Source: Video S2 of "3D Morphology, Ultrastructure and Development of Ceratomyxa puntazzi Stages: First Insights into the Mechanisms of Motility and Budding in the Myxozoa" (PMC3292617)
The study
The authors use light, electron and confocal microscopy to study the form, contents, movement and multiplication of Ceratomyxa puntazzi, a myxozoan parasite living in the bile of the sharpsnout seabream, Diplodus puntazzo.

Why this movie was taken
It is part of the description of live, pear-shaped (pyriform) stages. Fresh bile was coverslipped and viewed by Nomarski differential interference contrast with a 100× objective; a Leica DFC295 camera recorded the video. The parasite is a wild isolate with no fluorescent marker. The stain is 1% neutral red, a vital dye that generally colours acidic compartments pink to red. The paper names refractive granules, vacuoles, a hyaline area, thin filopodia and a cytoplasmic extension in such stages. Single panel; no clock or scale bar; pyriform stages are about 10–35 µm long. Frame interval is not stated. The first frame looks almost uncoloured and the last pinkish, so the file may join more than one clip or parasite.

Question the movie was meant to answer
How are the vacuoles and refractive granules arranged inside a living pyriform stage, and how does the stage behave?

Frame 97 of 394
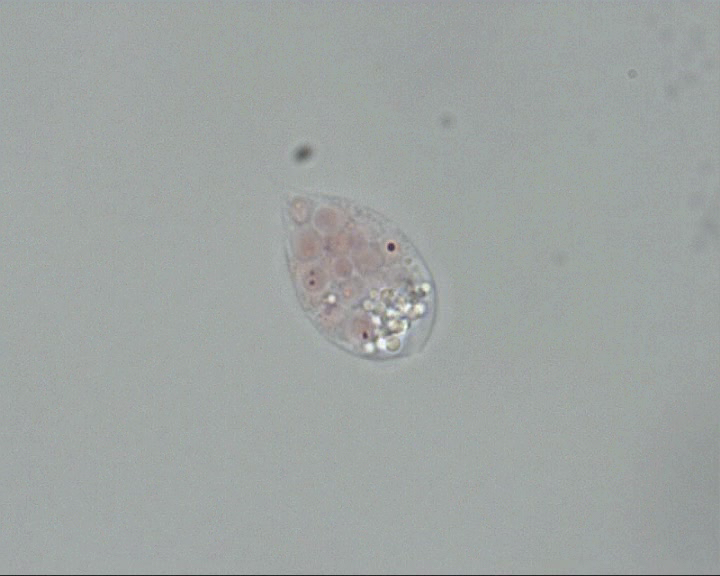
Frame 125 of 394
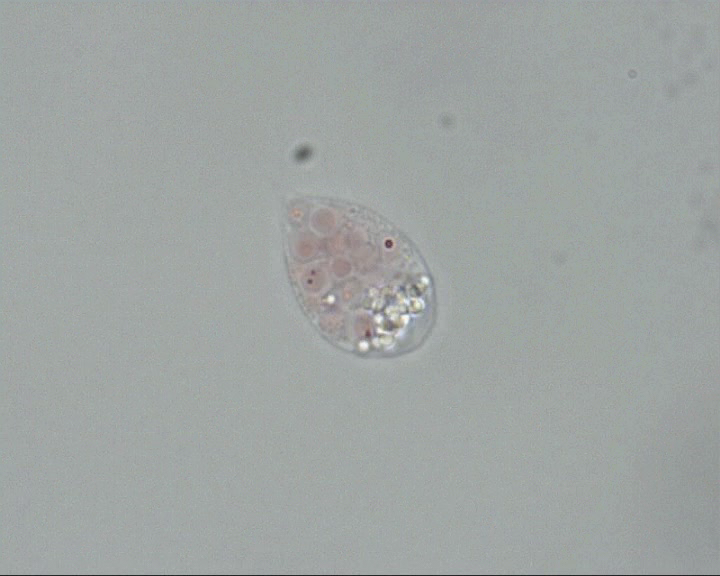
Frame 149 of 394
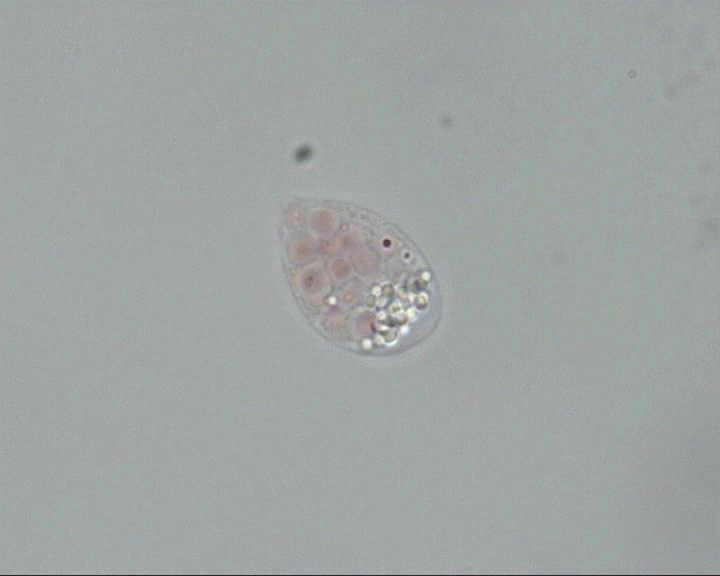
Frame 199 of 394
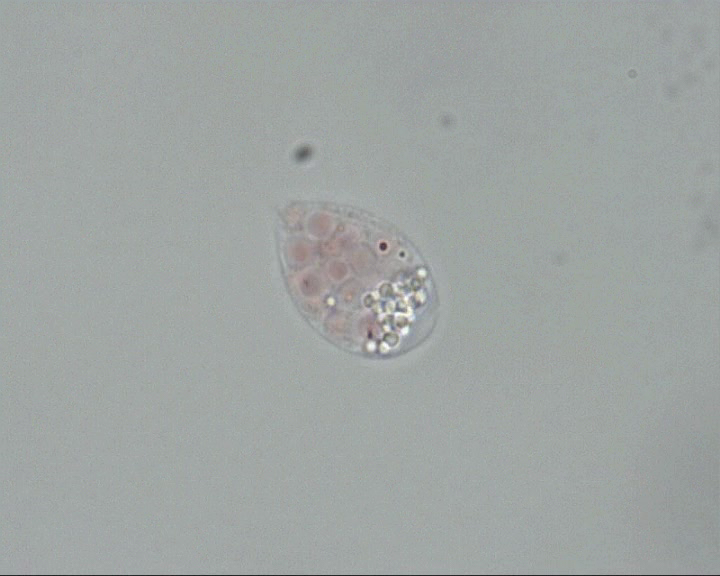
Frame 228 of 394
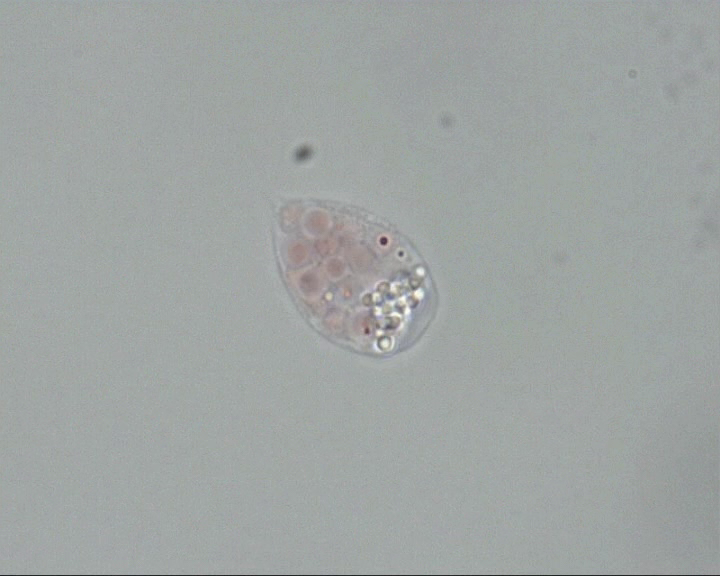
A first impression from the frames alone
The blunt end repeatedly swells and rounds its granule-free cap without extending filopodia or travelling. Seen: the cap margin becomes angular or shouldered around frames 90-101, 149-179, 235-256 and 380-392. The first three deformations round off again and the last persists. They are small, at most about half a granule diameter, and no granule enters the cap. The background names a hyaline area but not cyclic deformation. Known: pressure-driven blebs filled with clear cytoplasm occur in many amoeboid cells and have been proposed for another myxozoan, Ceratonova shasta. Inference: this stage may have a pulsing, bleb-like cortex that is mechanically active without producing locomotion, in contrast to the filopodial behaviour of the undyed stage. A slight roll or refocusing could produce part of the change.

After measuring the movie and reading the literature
A parasite's clear front edge ripples slightly
In one stained bile parasite the clear front rim forms small shifting shoulders with no long filopodia in focus, which looks like a quieter version of the rim undulation the authors already described, though rolling of the cell explains some of it.

What could not be shown comes first. Repeated swelling is not supported, and neither the cause nor the complete absence of filopodia can be tested in a single focal plane.

The observation concerns one stained Ceratomyxa puntazzi stage. Frames 1-2 show a different parasite left over from Video S1, and the stained clip has 149 distinct images with no known frame rate. By eye, the clear front rim is smooth, forms a lower-right shoulder or break, closes, forms another on the right, flattens, and ends with a small shoulder.

Of the four episodes listed, tracing clearly supports one. In frames 60-130 the cap outline varies by 0.57 px, against 0.26 px on the flank and 0.42 px frame noise. In 130-250 the gap narrows to 0.59 against 0.47 px. After 275 the rim is too faint to trace. The break moves both ways around the cap, so neither a pulse at one site nor a cycle is established. Projected front area makes one slow fall, rise and fall; it does not swell with each shoulder. The body turned about 25 degrees and shifted about 9% of its length, so roll probably contributes.

Long filopodia in focus are absent: the ridge score is 0.38 beside this cap, 0.27 in background and 2.66 for a filopodial cell in Video S1. Without smoothing it is 0.46 against 0.31, slightly higher during the first shoulder, and close to the rim the cell's halo hides short filopodia.

One of three other movies shows something similar. A large unstained stage in Video S1 has a doubled, shifting rim, but also short spurs at its lower margin, so it does not repeat the filopodia-free claim. The sporogonic stage in S4 has no comparable cap. S3, a still reconstruction, shows filopodia spreading in all directions, which makes hidden filopodia plausible in the stained cell.

The source paper already reports undulation of this area, probably provoked by filopodia, and calls it a lamellipodium; Figure 1 shows dense F-actin there and Figure 2 a scalloped rim. Blebs in Ceratonova shasta and membrane folds in Sphaerospora molnari are related but different.

My reading, inferred rather than shown, is slight ruffling of the anterior ectoplasm plus some roll. The only possible novelty is undulation without filopodia in one cell, at probability 0.15. A timed z-stack would settle that; actomyosin inhibitors would be needed for mechanism.

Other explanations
1. Roll, tilt or focus of an angular cap without active deformation: 0.25 as main cause, and a likely contributor throughout. FOR: 25 deg turn, internal structures change focus, late contrast loss in cap and flank, flank also varies in 130-250. AGAINST: flank steadier in 60-130; only weak link (r 0.22) to a crude granule focus measure.
2. Pressure-driven blebs: 0.10. FOR: clear cap, little displacement, one slow area rise from frame 50 to 149; blebs in C. shasta and small blebs plus one large TEM bleb in the source. AGAINST: no hemispherical bulge; area does not follow shoulders; changes of 1-4 px; the rim flattens, breaks or doubles.
3. Unseen filopodia pulling the rim, the authors' own model: a variant inside the favoured 0.60, about half of it. FOR: bright dots at shoulders, spurs on the S1 large stage, and S3 shows filopodia spreading in all directions around the cap with web-like bases. AGAINST: none swings visibly into plane.
4. Dye or coverslip stress: 0.05 as main cause; no matched control. One unstained S1 cell argues against dye alone.

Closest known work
Nearest: PMC3292617 (source, opened in passages): same species and region, live undulation of the hyaline area. Left as possibly new: small cap undulation in one stained stage with no long in-plane filopodia; the authors tie it to filopodia. 
PMC6843538 (Ceratonova shasta, opened in passages): polarized and circus hyaline blebs, little or no displacement; differs in large hemispherical blebs of about 20 s, and species. 
PMC5159882 (Sphaerospora molnari, opened in passages): transient membrane folds rotate the cell on the spot; differs in being fast, all over the surface, and a blood stage. 
PMC9841901 (Ceratomyxa sargus): found, not opened.

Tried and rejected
Repeated swelling: front-sector area gave one slow change, not one per shoulder. Filopodia-free repeat in S1: left side clean but spurs at the lower margin. Short-filopodia test close to S2's rim: inconclusive because of the halo. Whole-body trace: cut off the tip and jumped inward, used only for orientation and centroid. Cap curvature: late peaks are tracing failures. Travelling circus wave: break wanders both ways, not claimed. Dark spot as drift marker: optical dirt. Contrast with the 'undyed stage' in this file: those 2 frames are another parasite. Checks failed; cluster centres were interpolated from values printed in a check for checks.

